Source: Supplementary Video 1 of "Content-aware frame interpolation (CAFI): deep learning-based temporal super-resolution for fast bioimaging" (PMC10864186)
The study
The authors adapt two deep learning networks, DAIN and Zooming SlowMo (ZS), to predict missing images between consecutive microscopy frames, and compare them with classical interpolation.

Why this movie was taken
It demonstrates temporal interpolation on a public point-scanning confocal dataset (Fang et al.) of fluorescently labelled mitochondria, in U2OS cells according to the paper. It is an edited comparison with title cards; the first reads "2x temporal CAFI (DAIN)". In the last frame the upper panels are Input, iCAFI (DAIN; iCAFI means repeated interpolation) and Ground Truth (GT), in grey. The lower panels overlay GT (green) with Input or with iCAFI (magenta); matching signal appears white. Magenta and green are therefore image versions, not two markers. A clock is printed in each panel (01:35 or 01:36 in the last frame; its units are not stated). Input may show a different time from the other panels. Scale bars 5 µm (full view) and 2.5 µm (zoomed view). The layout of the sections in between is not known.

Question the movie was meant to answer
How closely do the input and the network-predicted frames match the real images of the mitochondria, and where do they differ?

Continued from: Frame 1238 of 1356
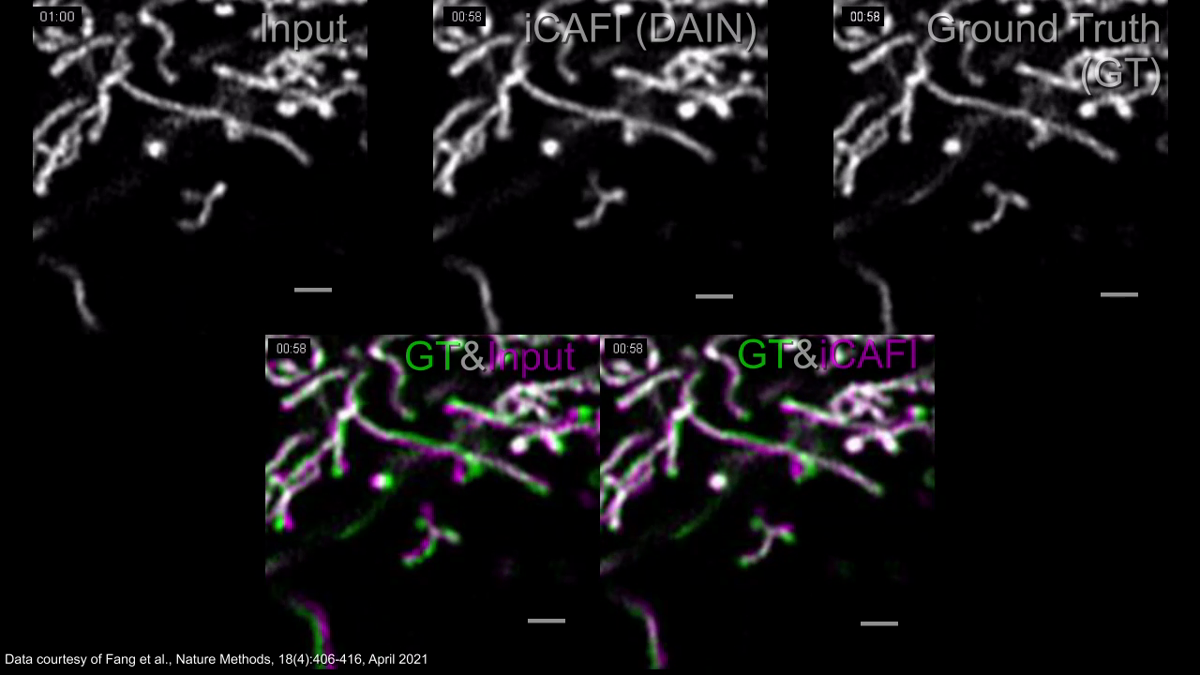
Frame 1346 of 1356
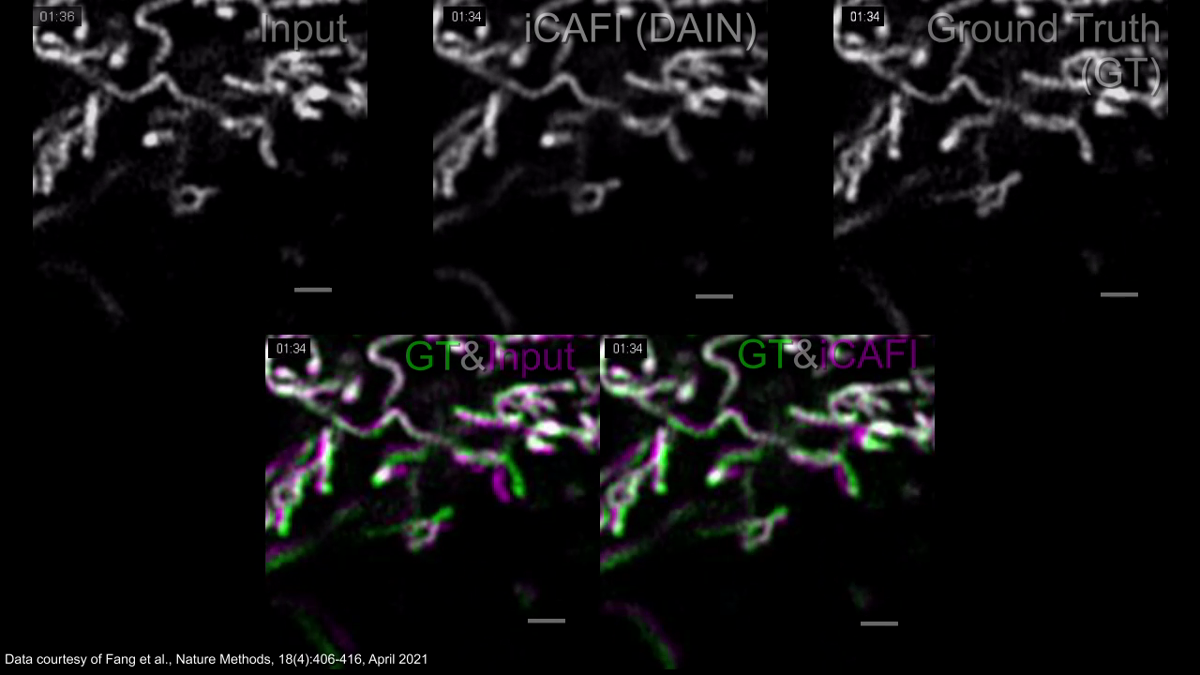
The network loses tension a second time in the closing stretch. The long tubule is smooth to 01:10, bowed and lumpy at 01:14–01:18, straighter from 01:20 to 01:26, wavy at 01:27 and kinked from 01:30, so pull probably relaxes, returns and fails again. The strand meeting the kink looks like a neighbouring tubule whose free end approached from above, so new contact or fusion is likely there.

The branched mitochondrion folds its arms together by 01:04 and looks like a ring with a tail by 01:11; an arm stands out again at 01:12, and from 01:13 the ring persists. Reversible folding followed by tip fusion would explain this, though close contact could too. The thin tubule swings past this ring at 01:22–01:23 and reaches the faint strand by 01:24. The small bright bead becomes a short curved tubule by 01:34, perhaps tipping into the focal plane.

At 01:23 the prediction draws the swinging tubule as a faint copy of its 01:24 position. At 01:34, two steps from 01:36, it misplaces the short curved tubule, the bent free end and the ring's tail, and weakens the strand reaching the ring: loosely held or dim mitochondria again fare worst.

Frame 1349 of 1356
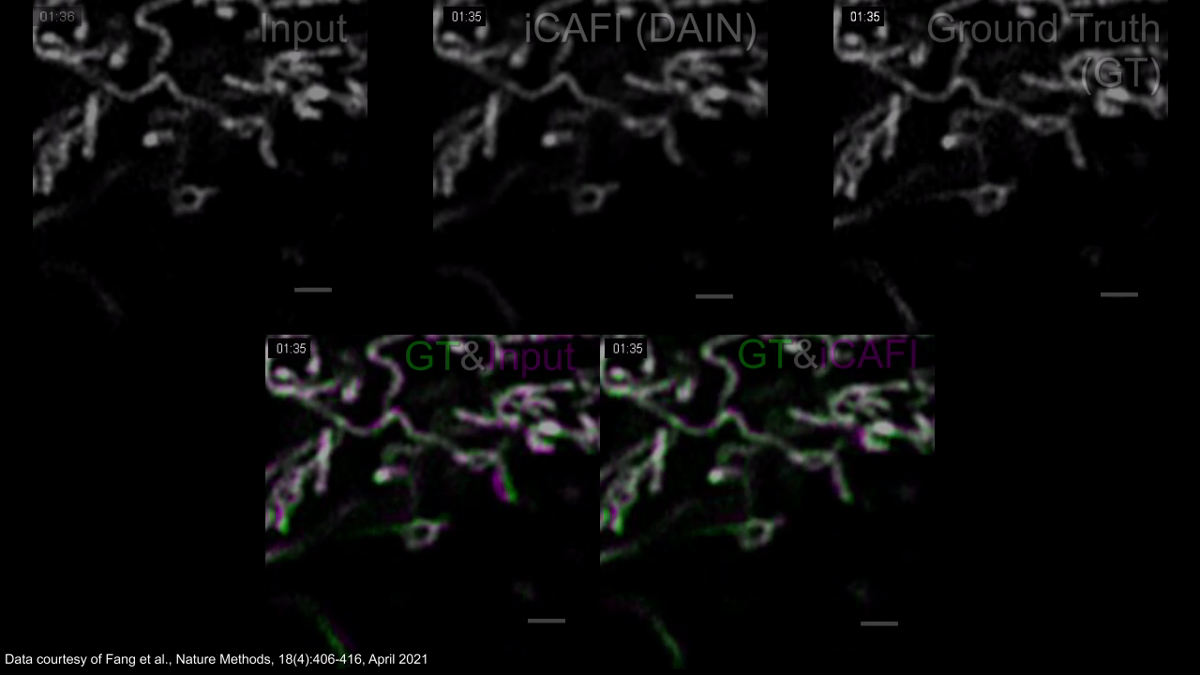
The loosely held mitochondria keep flexing between 01:34 and 01:35, while the kinked tubule and the ring hold their shapes. The short curved tubule beside the small bright mitochondrion gives way to a faint arc and a short stub in this one step while its bright end stays put. It dims more than its neighbours, so the fade-out alone cannot explain this, and it had the same split look at 01:32. Such quick, reversible change favours a bent tubule whose limbs swing apart or tip through the focal plane over lasting growth, though thinning remains possible.

The kinked tubule's free end swings part of the way to its 01:36 position, and the ring's tail swings down.

One step from a real image, the 4x prediction follows the free end well. Its ring resembles the 01:36 image slightly more than the real 01:35 one. It still under-represents the strand reaching the ring and the distant arc, both visible in the real image; the strand is missing from Input at 01:36. Proximity in time helps with smooth bending, but not with brief, dim signals.

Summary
Mitochondria in this U2OS cell form a branched network of flexible tubules. From other work, motors and the cytoskeleton move and hold them, while fission and fusion rewire them. The network held its two-armed layout from 00:00 to 01:36, suggesting stable tracks, while its free ends kept changing. An isolated hook bent in the first step, curled further, and was nearly straight one step after 00:10. A large loop opened at its corner between 00:02 and 00:03; by about 00:48 its freed lower arc met the link from a three-way junction, and the loop's upper side then let go. A thin tubule grew out from 00:15 to 00:22 and was folded back by 00:27. A branched mitochondrion left the hook's site between 00:34 and 00:35 and formed a lasting ring by 01:13. At 01:21–01:24 another thin tubule shot past this ring and met a faint strand. The long tubule bowed, straightened, and buckled from 01:27. All four views replay this one recording, so they are not independent events.

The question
Largely answered for this cell. Prediction follows well-held tubules and smooth bending closely. In the close-ups its mean correlation with the real image at withheld times is about 0.92 at 2x, against 0.89 for either neighbouring input; halfway between inputs at 4x it is 0.88 against 0.81–0.84. One step from an input at 4x the gain over that input is small. A plain average of the two inputs scores about as well (0.93 and 0.89), so these figures, from rendered panels, do not prove better motion recovery. Errors gather at loosely held mitochondria that jump. At 2x the hook was fragmented at 00:11 and the departing branched mitochondrion omitted at 00:35; at 4x both were drawn as two overlapping, cross-faded positions. The hook's first bend was about half recovered at 2x (377) but hardly at 4x (1067), and the loop's opening was drawn too early at 4x (1073). Brief or dim strands stay weak even one step from a real image (1349). The overlaid Input is not always the image in the Input panel: at late odd 2x times the panel shows the next image and the overlay the previous one. Predictions at supplied times test nothing.

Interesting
First, the loop's opening, the later joining and the release of its other side could be fission and fusion that swapped partners and redistributed contents. I am moderately sure of the break and less sure of the fusion. Labelled DRP1 would test the divisions, and photoactivating a matrix marker in one tubule would show whether contents mix.

Second, thin tubules repeatedly shot out within a few steps, then retracted or met another mitochondrion. Elsewhere KIF5B drives such tubulation (PMC7478960), and tension can also detach the tubule (PMC10998583). The extension is clear; motor, fusion and detachment are untested here. Labelled microtubules and acute kinesin inhibition would help.

Third, the ring formed after folding may mean that one mitochondrion fused its own tips. I am fairly sure that it stayed closed in view, but not that it fused. Super-resolution imaging, FRAP around the ring, and mitofusin knockdown would help. The long tubule's bowing and buckling could likewise report changing tension, but its cause is a guess. Fast z-stacks would show which thin strands merely left focus, a doubt affecting all of these.

